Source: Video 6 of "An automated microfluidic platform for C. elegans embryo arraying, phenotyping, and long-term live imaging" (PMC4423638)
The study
The authors build a microfluidic chip in which C. elegans worms are cultured and their naturally laid eggs are carried by flow into an array of 20 micro-incubators, one embryo in each, for long-term live imaging. They use it to study embryonic development and mitochondrial biology.

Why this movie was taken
It is part of the basic description of embryo development on the chip, in wild-type embryos without drug treatment. Brightfield only, no fluorescent marker; 63x NA 1.4 oil objective. The 20 panels (4 rows of 5) show the 20 incubators of one array in parallel; each incubator is a semicircular pocket about 35 µm wide and 38 µm long, moulded in transparent silicone (PDMS). A slow flow of liquid holds the embryos in place. Filming starts once the array is filled. The chip is typically kept at 25 °C. The methods give one brightfield scan of the array per minute; the interval between the frames of this file is not stated, and no clock is printed. Scale bar 10 µm.

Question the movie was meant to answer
How does each of the 20 embryos change over time in its incubator, and how do timing and outcome compare between embryos?

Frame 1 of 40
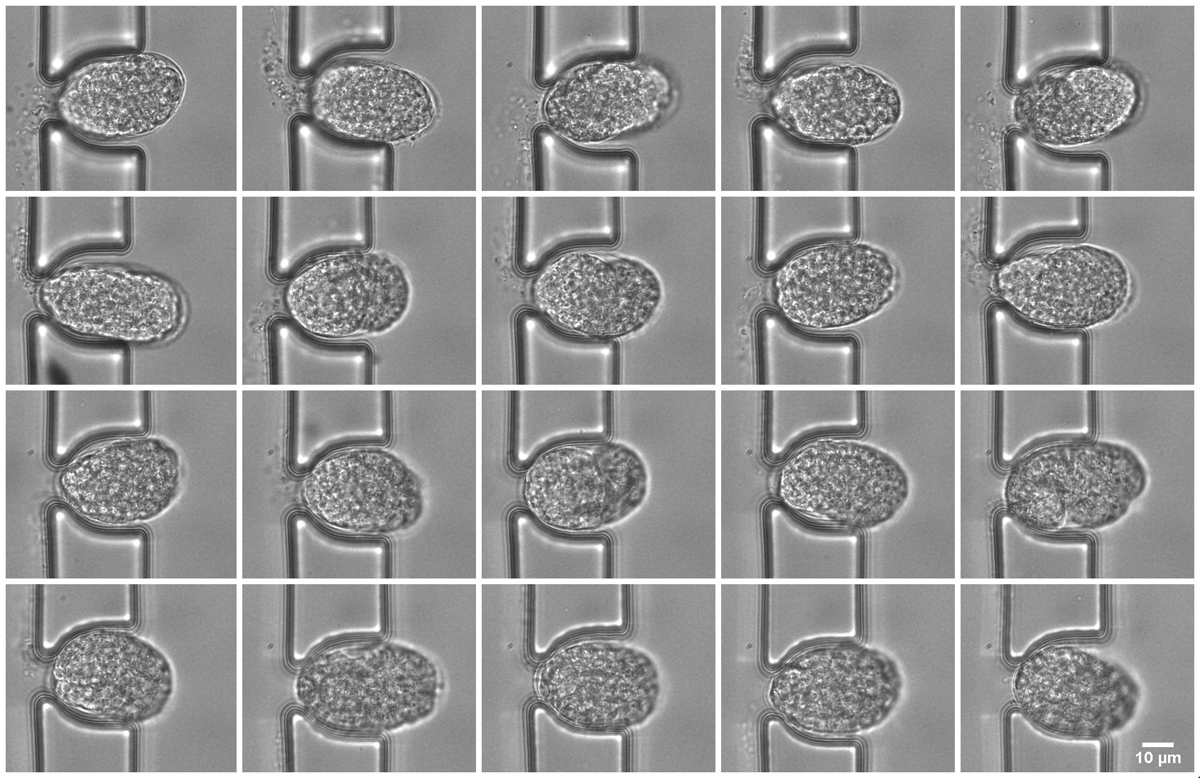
Each incubator holds one wild-type C. elegans embryo, sealed in a chitin-containing eggshell with a permeability barrier beneath it and provisioned with maternal yolk, so it needs little from outside except oxygen and a suitable temperature. Normally, an embryo laid at about the 30-cell stage gastrulates and divides to roughly 550 cells. The epidermis then encloses it and its actin-based contraction squeezes the ball into a worm, which elongates through comma and fold stages, begins to twitch once muscle works, and finally hatches by breaking the shell. The array asks whether 20 naturally laid embryos follow this programme, and how closely in step.

At the start, most embryos are compact ovoids that nearly fill their shells, packed with refractile granules, probably yolk and lipid, which scatter light and hide individual cell borders. No clear worm outline is visible, which fits the gastrulation and cell-proliferation period, although exact cell counts cannot be read. They do not look fully synchronous: two embryos in the third row, the third and fifth, show an internal crease or indentation, and the last embryo of the top row has a notch in its outline. These are possibly the onset of body shaping, so these embryos may be older; later frames will test that.

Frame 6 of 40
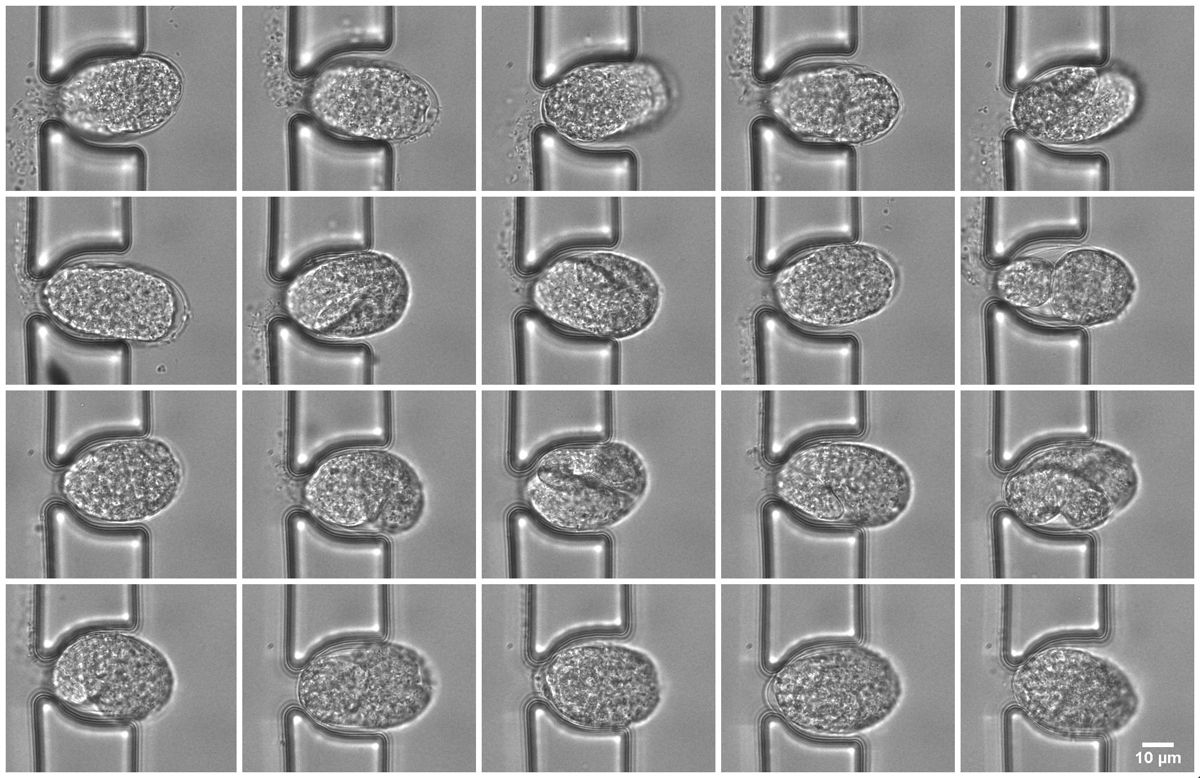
The older embryos are turning from balls into worms. In these, the epidermis has probably finished enclosing the body, and its circumferential actin bundles, tensioned by myosin mainly in the lateral seam cells, squeeze the girth so that the incompressible contents lengthen. The rigid shell leaves no room, so the body bends ventrally and folds back on itself.

The third and fifth embryos of the third row lead: their creases become long clefts between two body limbs, close to a two-fold shape. The fifth also presents a lengthwise slit and then crossing limbs in successive frames, so its muscle may already be starting to turn it. Both support the earlier suspicion that these embryos were older. The last embryo of the top row and the second and third of the second row follow with deepening folds, while the second row's last embryo goes from smooth ovoid to a deeply indented, comma-like form. Shallower indentations appear in several others, including the second and fourth of the third row and the first of the bottom row.

About half remain granular ovoids, probably still finishing proliferation or enclosure. The spread could reflect different ages at laying or capture, or different rates; later timing will have to separate these.

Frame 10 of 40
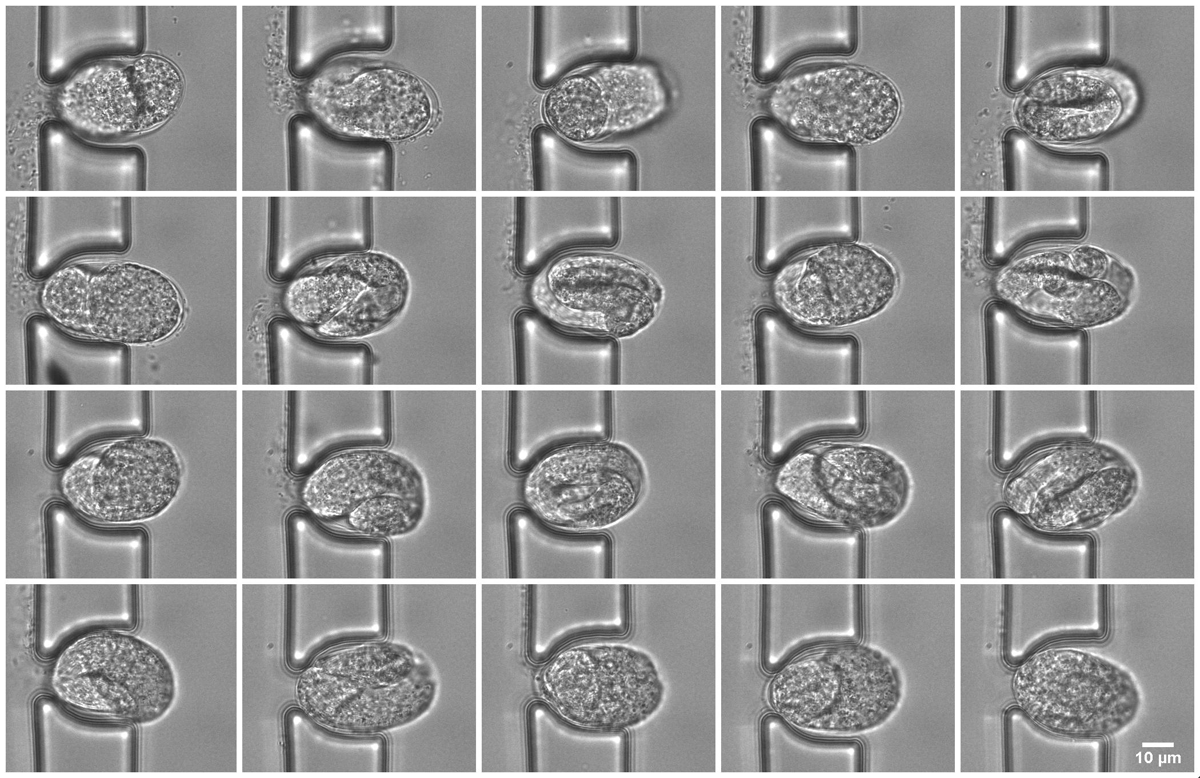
Elongation is now spreading to the younger embryos, while the older ones have probably begun to move. The second row's last embryo goes from comma-like to tightly folded, with several narrow body limbs packed side by side. Behind it, embryos that were smooth ovoids develop clefts: the first three of the top row, the first and fourth of the second, the first of the third and the fourth of the bottom. Their repeat of the leaders' shapes supports an age difference rather than a different programme.

The third row's fourth embryo, and others already folded, present a different arrangement in nearly every frame, so the body is probably turning inside its shell as body-wall muscle starts contracting. In other studies, muscle activity begins at about 1.7-1.8-fold, and its pull on the epidermis is required for further elongation; without it, embryos arrest near two-fold (PMC11189629).

The fourth embryo of the top row and the last of the bottom row still lack a clear fold. The bottom row's third shows only a faint flank notch near the channel end, so it may be just beginning to bend.

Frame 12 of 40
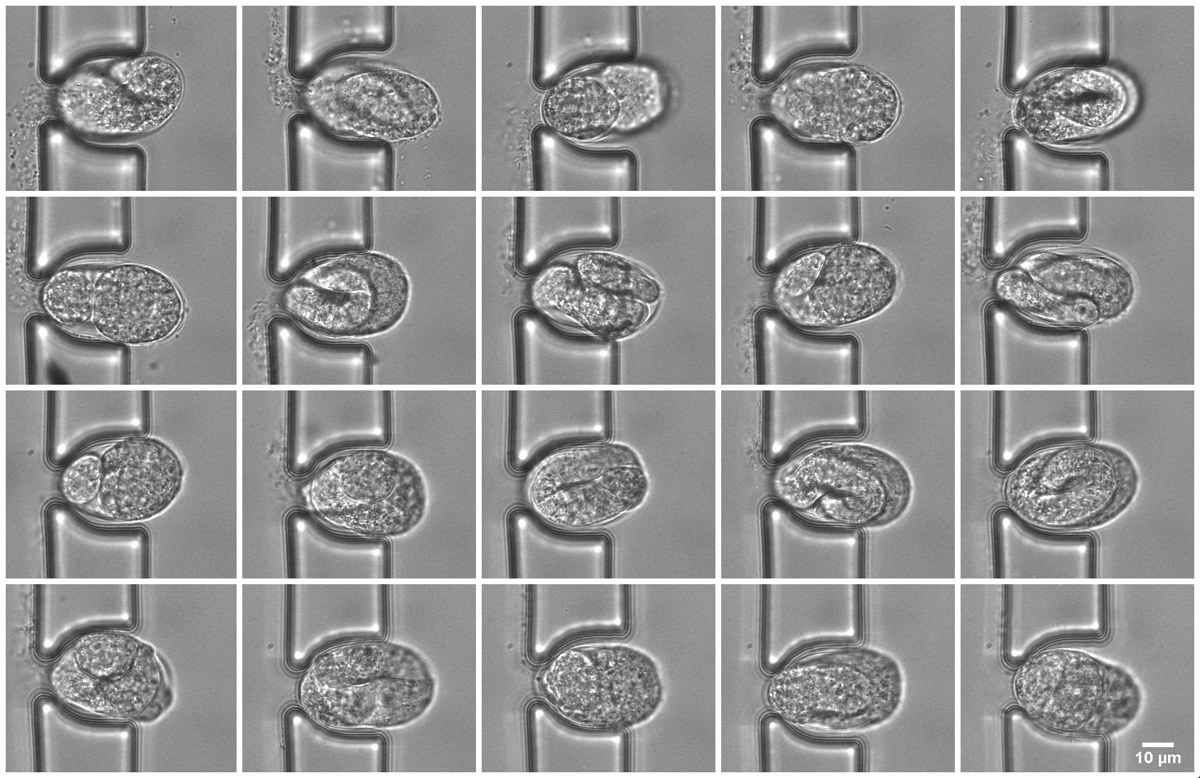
The older embryos are now moving vigorously inside their shells, and the younger ones keep bending. The third embryo of the second row goes from nested folds to a twisted stack of limbs, and the third of the third row rearranges in each frame. Their shells hardly shift, so flow is not simply turning the eggs; body-wall muscle is probably rolling the bodies. In other work, hemidesmosome-like attachments pass this pull to the epidermis and are strengthened by it (PMC6514414), which helps each stretch to be kept. The frames show one optical slice, so a new arrangement alone does not measure growth.

The younger embryos change more steadily. In the first embryos of the second and third rows, the notch deepens into a boundary setting off a small rounded lobe, probably head or tail, as the body bends. The fourth of the bottom row swaps its cross-wise crease for a lengthwise contour, possibly its first roll. The last there gains a curved cross-wise boundary, the form its neighbours took as they began to bend, so it is probably starting morphogenesis. The bottom row's third keeps a small notch on one flank, while the top row's fourth still lacks a clear fold.

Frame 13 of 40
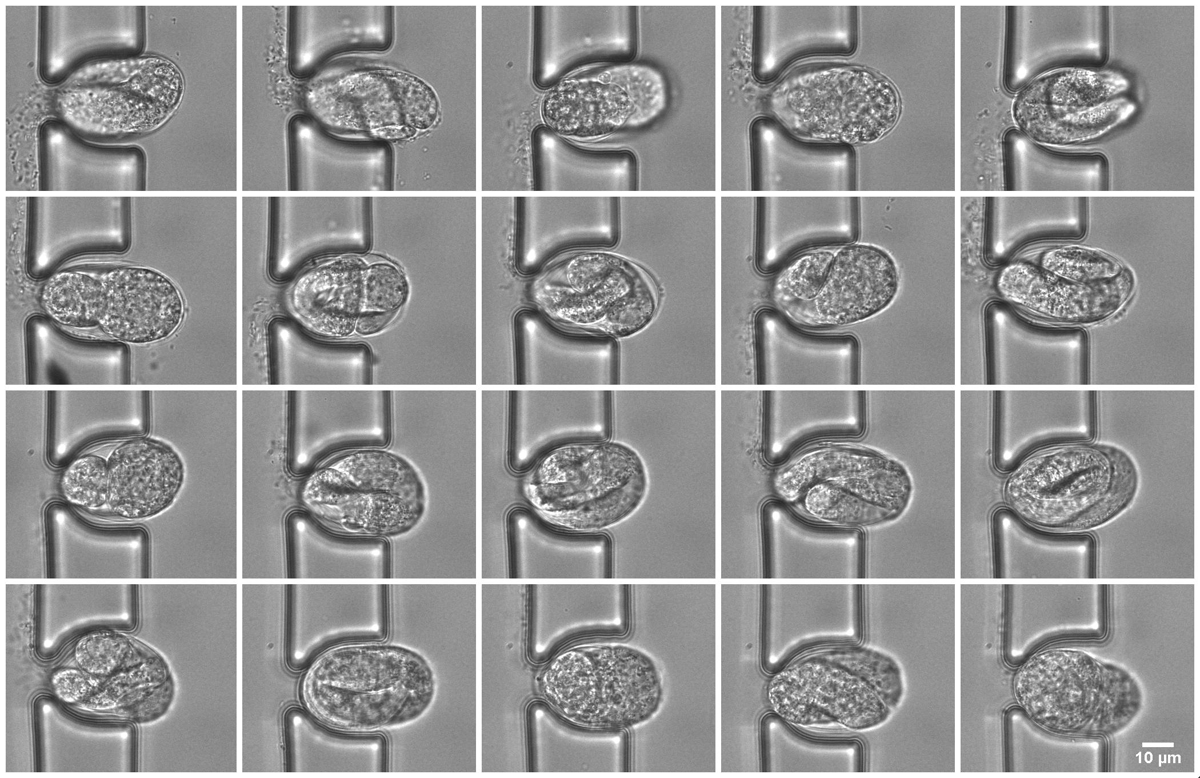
Body-wall muscle activity is probably reaching more of the array. The second embryo of the third row goes from one rounded inner lobe to a lengthwise cleft with limbs on either side. The top row's second swaps lengthwise contours for cross-wise boundaries, and the second row's second trades its nested curve for limbs crossed by a sharp boundary. Reorientation this abrupt, in shells that stay seated, fits rolling better than gradual epidermal squeezing.

In the first embryos of the second and third rows, the line that cut off the lobe opens into a continuous body with a notch. The lobe is therefore a bent body end, and I was too quick to read its boundary as steady deepening: some of that was probably a turn relative to the focal plane. The second row's fourth embryo shows a sharper notch, consistent with continued bending.

The two bottom-row stragglers also show early shaping. The last keeps its cross-wise boundary, and the third now carries a notch and a faint cross-wise contour that set off a lobe at the channel end. The top row's fourth remains granular and without a clear fold.

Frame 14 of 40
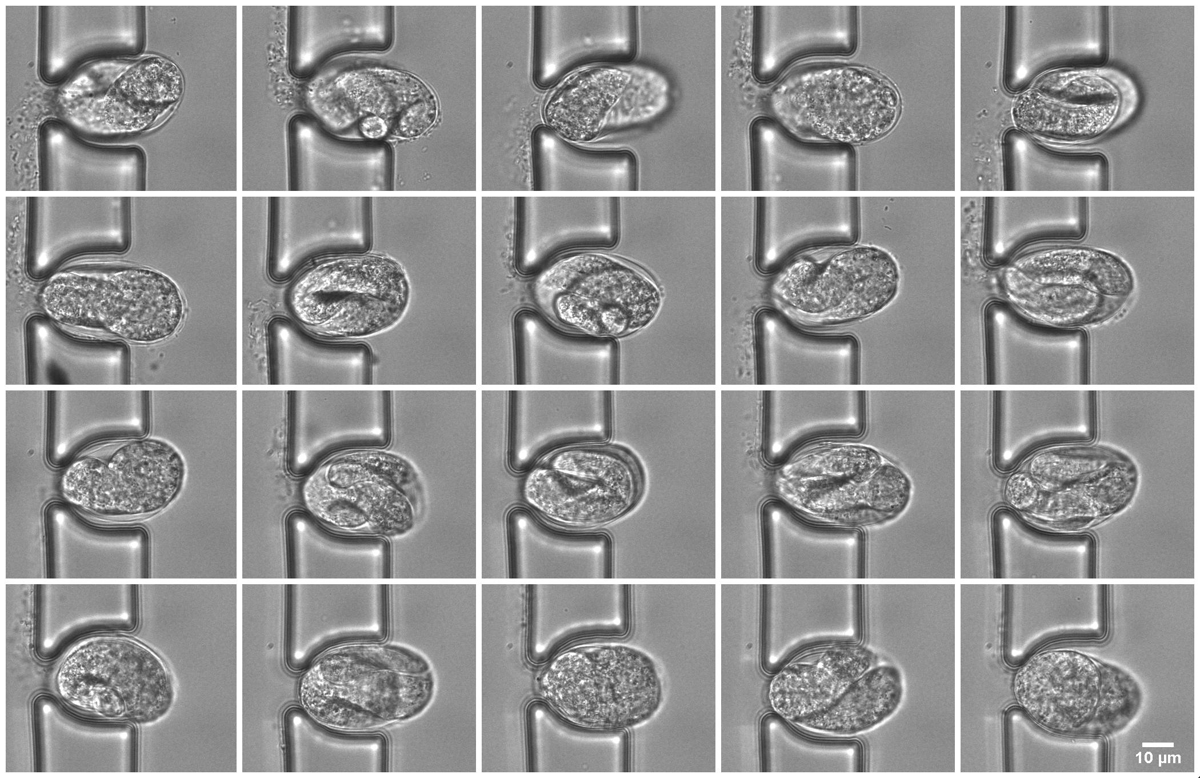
Body-wall muscle is probably still rolling the folded embryos, which are now thin enough for body ends to show among the coils. In the top row's second embryo, cross-wise boundaries give way to a small, sharply rimmed disc, and the third row's last embryo gains a similar rounded profile at the shell's channel end. These are probably tails or narrow limbs cut across by the focal plane. The third row's second embryo exchanges its lengthwise cleft for S-shaped limbs, leaving a clearer pocket inside the shell, which is either perivitelline fluid or an out-of-focus limb.

The less folded embryos also turn. The second row's first embryo loses its waist and appears almost smooth, while the fourth's walled-off lobe opens into a shallow notch. Bending is unlikely to have reversed, so both probably show another face; the fourth's sharper notch, which I read as continued bending, is therefore weak evidence of it. If muscle drives these turns, twitching may be starting here too.

The bottom row's last embryo now has a sharp cross-wise boundary between a large and a small lobe, a clear early bend. The third there holds its shallow notch without deepening it, and the top row's fourth remains a granular ovoid, the clearest laggard.

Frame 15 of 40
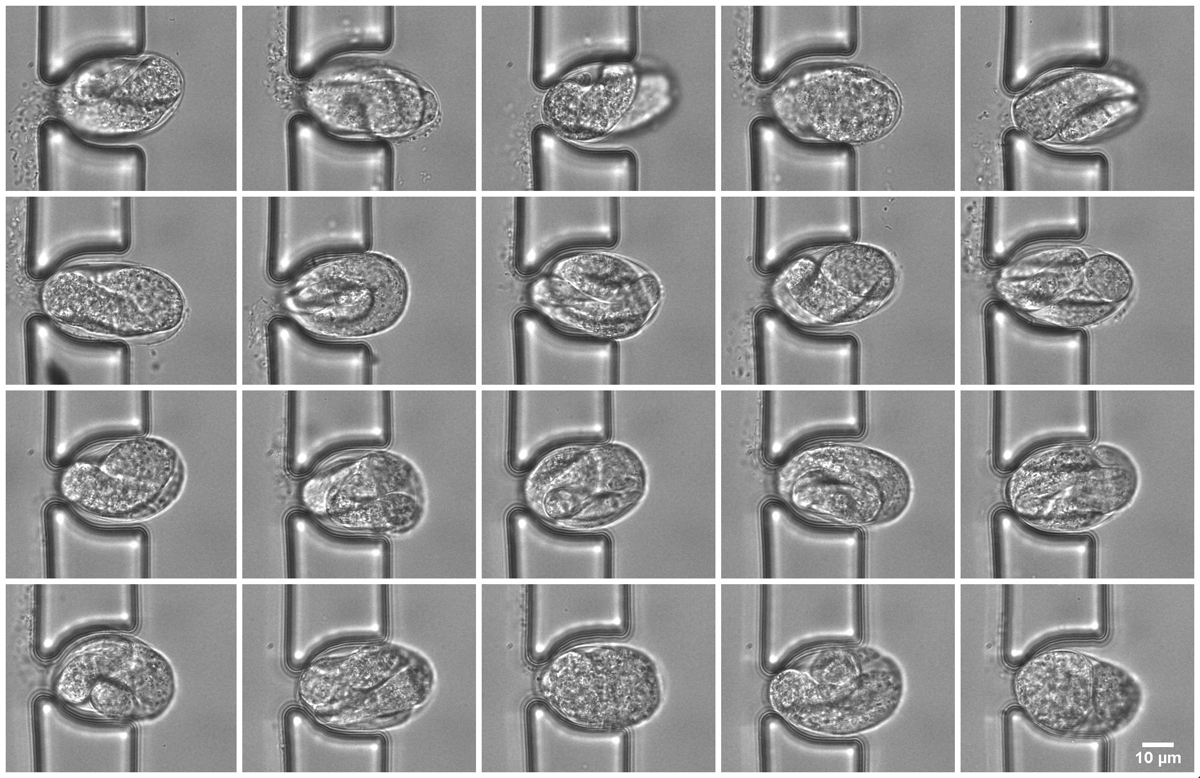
Muscle-driven rolling probably continues in the folded embryos and now looks likely in a less folded one. In the fourth embryo of the second row, the shallow notch becomes a deep cleft beside a large rounded lobe again, so the bend never reversed and the earlier smooth profile was a turned view. The first in that row regains a slight waist, which fits the same reading.

The rounded profiles in the top row's second and third row's last embryos vanish as broad limbs replace them, consistent with narrow body parts cut across by the focal plane. In the second row's third, sharp limbs now occupy a pale pocket near the channel, so that space was fluid or held an out-of-focus limb. In other work, early movement flips the body between dorsal and ventral coils without needing synaptic transmission, which becomes necessary only for later motion (PMC9448323). Single stills cannot show which kind this is.

The bottom row's last embryo keeps its cross-wise boundary. The third there hardly changes, its notch still shallow, so morphogenesis may be stalling early; the top row's fourth remains granular without a fold.

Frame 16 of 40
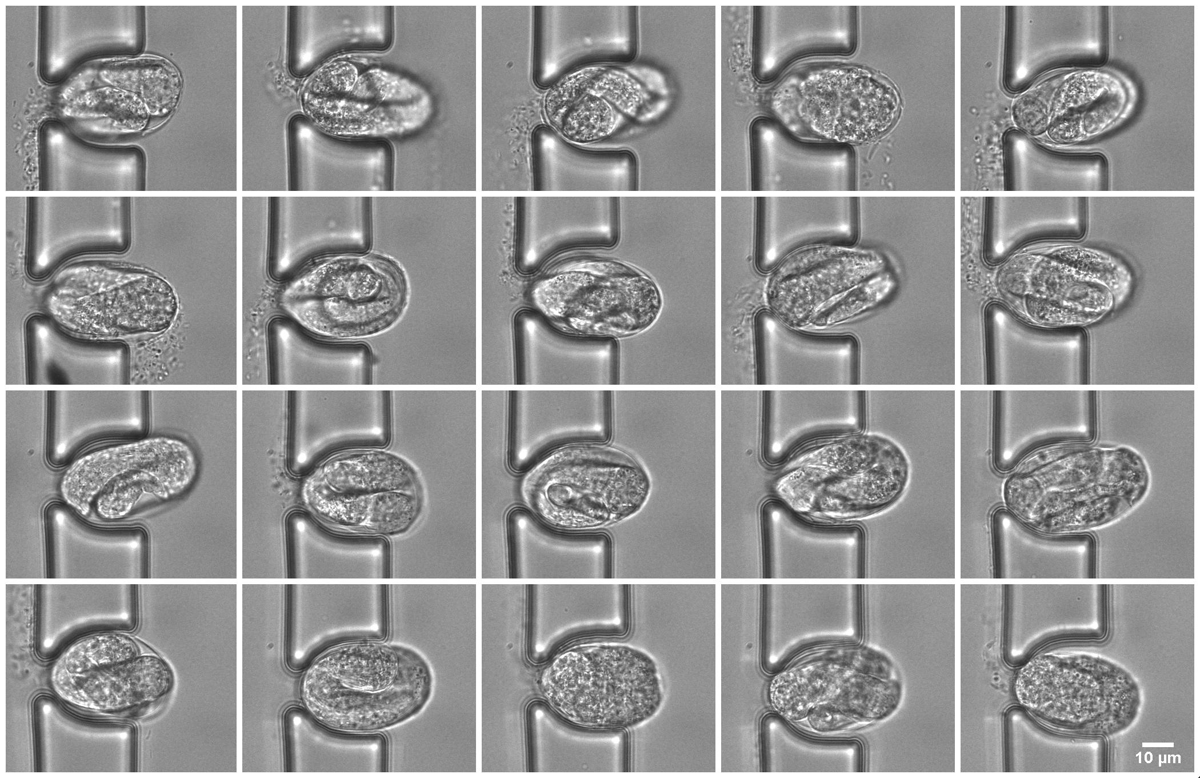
Whole eggs now move as well as the worms inside them. Eggs in several rows tilt or reseat in the same interval while their pockets stay fixed: the second of the top row, the fourth and last of the second, and the first, fourth and last of the third. A disturbance of the flow is the likeliest cause, so I was too firm that shells stay seated, and new views in this frame are weak evidence of muscle-driven turning.

The tilt does give one clear view. In the first embryo of the third row, the body lies as one thick, curved limb with a narrower end tucked beneath it, probably the tail: epidermal elongation has folded a body that has outgrown its shell. The fourth embryo of the second row swaps its deep cleft and rounded lobe for lengthwise limbs, and the last there shows a broad inner loop; both may combine a roll with the egg's tilt. The bottom row's last embryo loses its cross-wise boundary as its far end comes into focus, so the bend is hidden rather than undone.

In the top row's fourth, the granular mass draws back from a paler zone at the channel end. This may be early body shaping, but contraction of failing tissue or the small egg movement could look similar. The bottom row's third keeps its shallow notch.

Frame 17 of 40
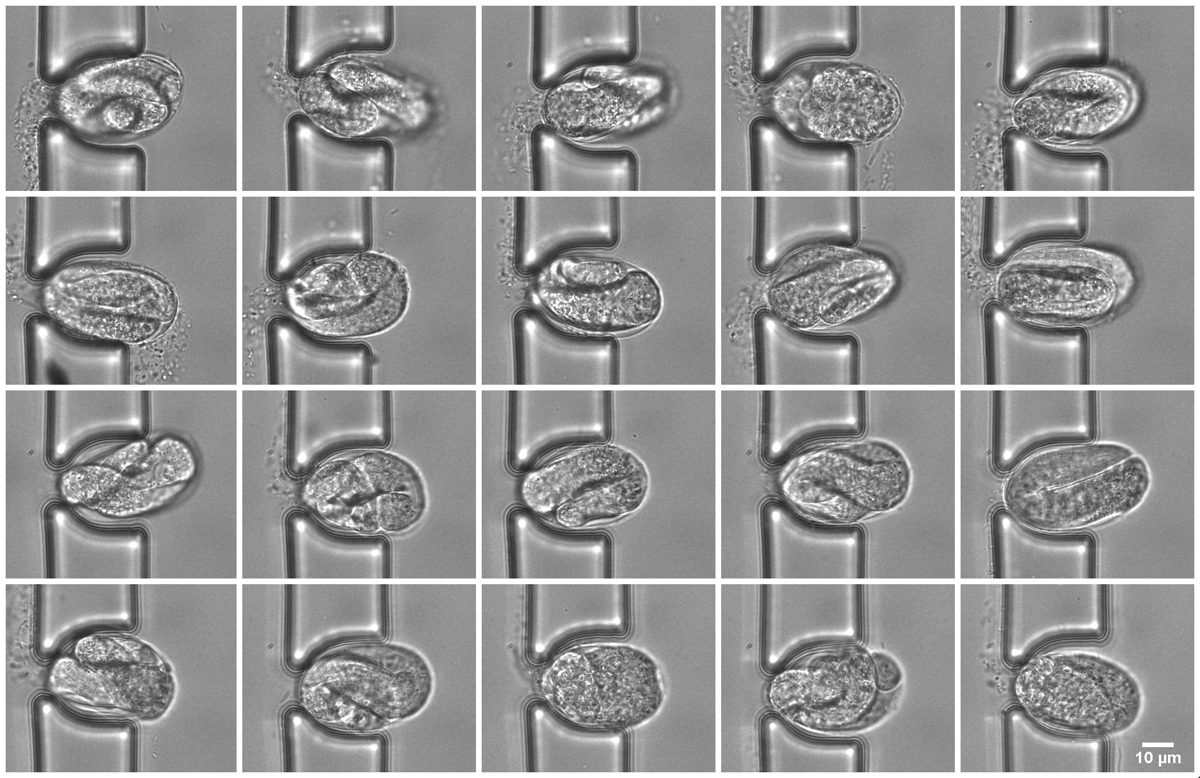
Body-wall muscle probably keeps re-coiling the folded embryos, and their separate limbs are now easier to follow. In the third embryo of the second row, one limb clearly doubles back along a lengthwise cleft. The first in that row, almost smooth a few frames ago, shows lengthwise limbs side by side, so it was more folded than that view suggested. The first of the third row trades its single thick curve for a notched, twisted body, and the fourth of the bottom row brings a small rounded profile, probably a head or tail end, to the shell's open end. In the third row's last embryo, a fine straight line now runs lengthwise between a smooth limb and a granular one; it is most simply the seam where the two are pressed together.

In the top row's fourth, the granular mass rounds up further away from the pale channel end. It is gathering into a ball rather than lengthening, which weakens my reading of early shaping and makes delay or arrest more likely. The bottom row's last shows a faint oblique contour where its cross-wise boundary used to be, so it is probably seen from another side. The third there keeps its shallow flank notch and scarcely changes.

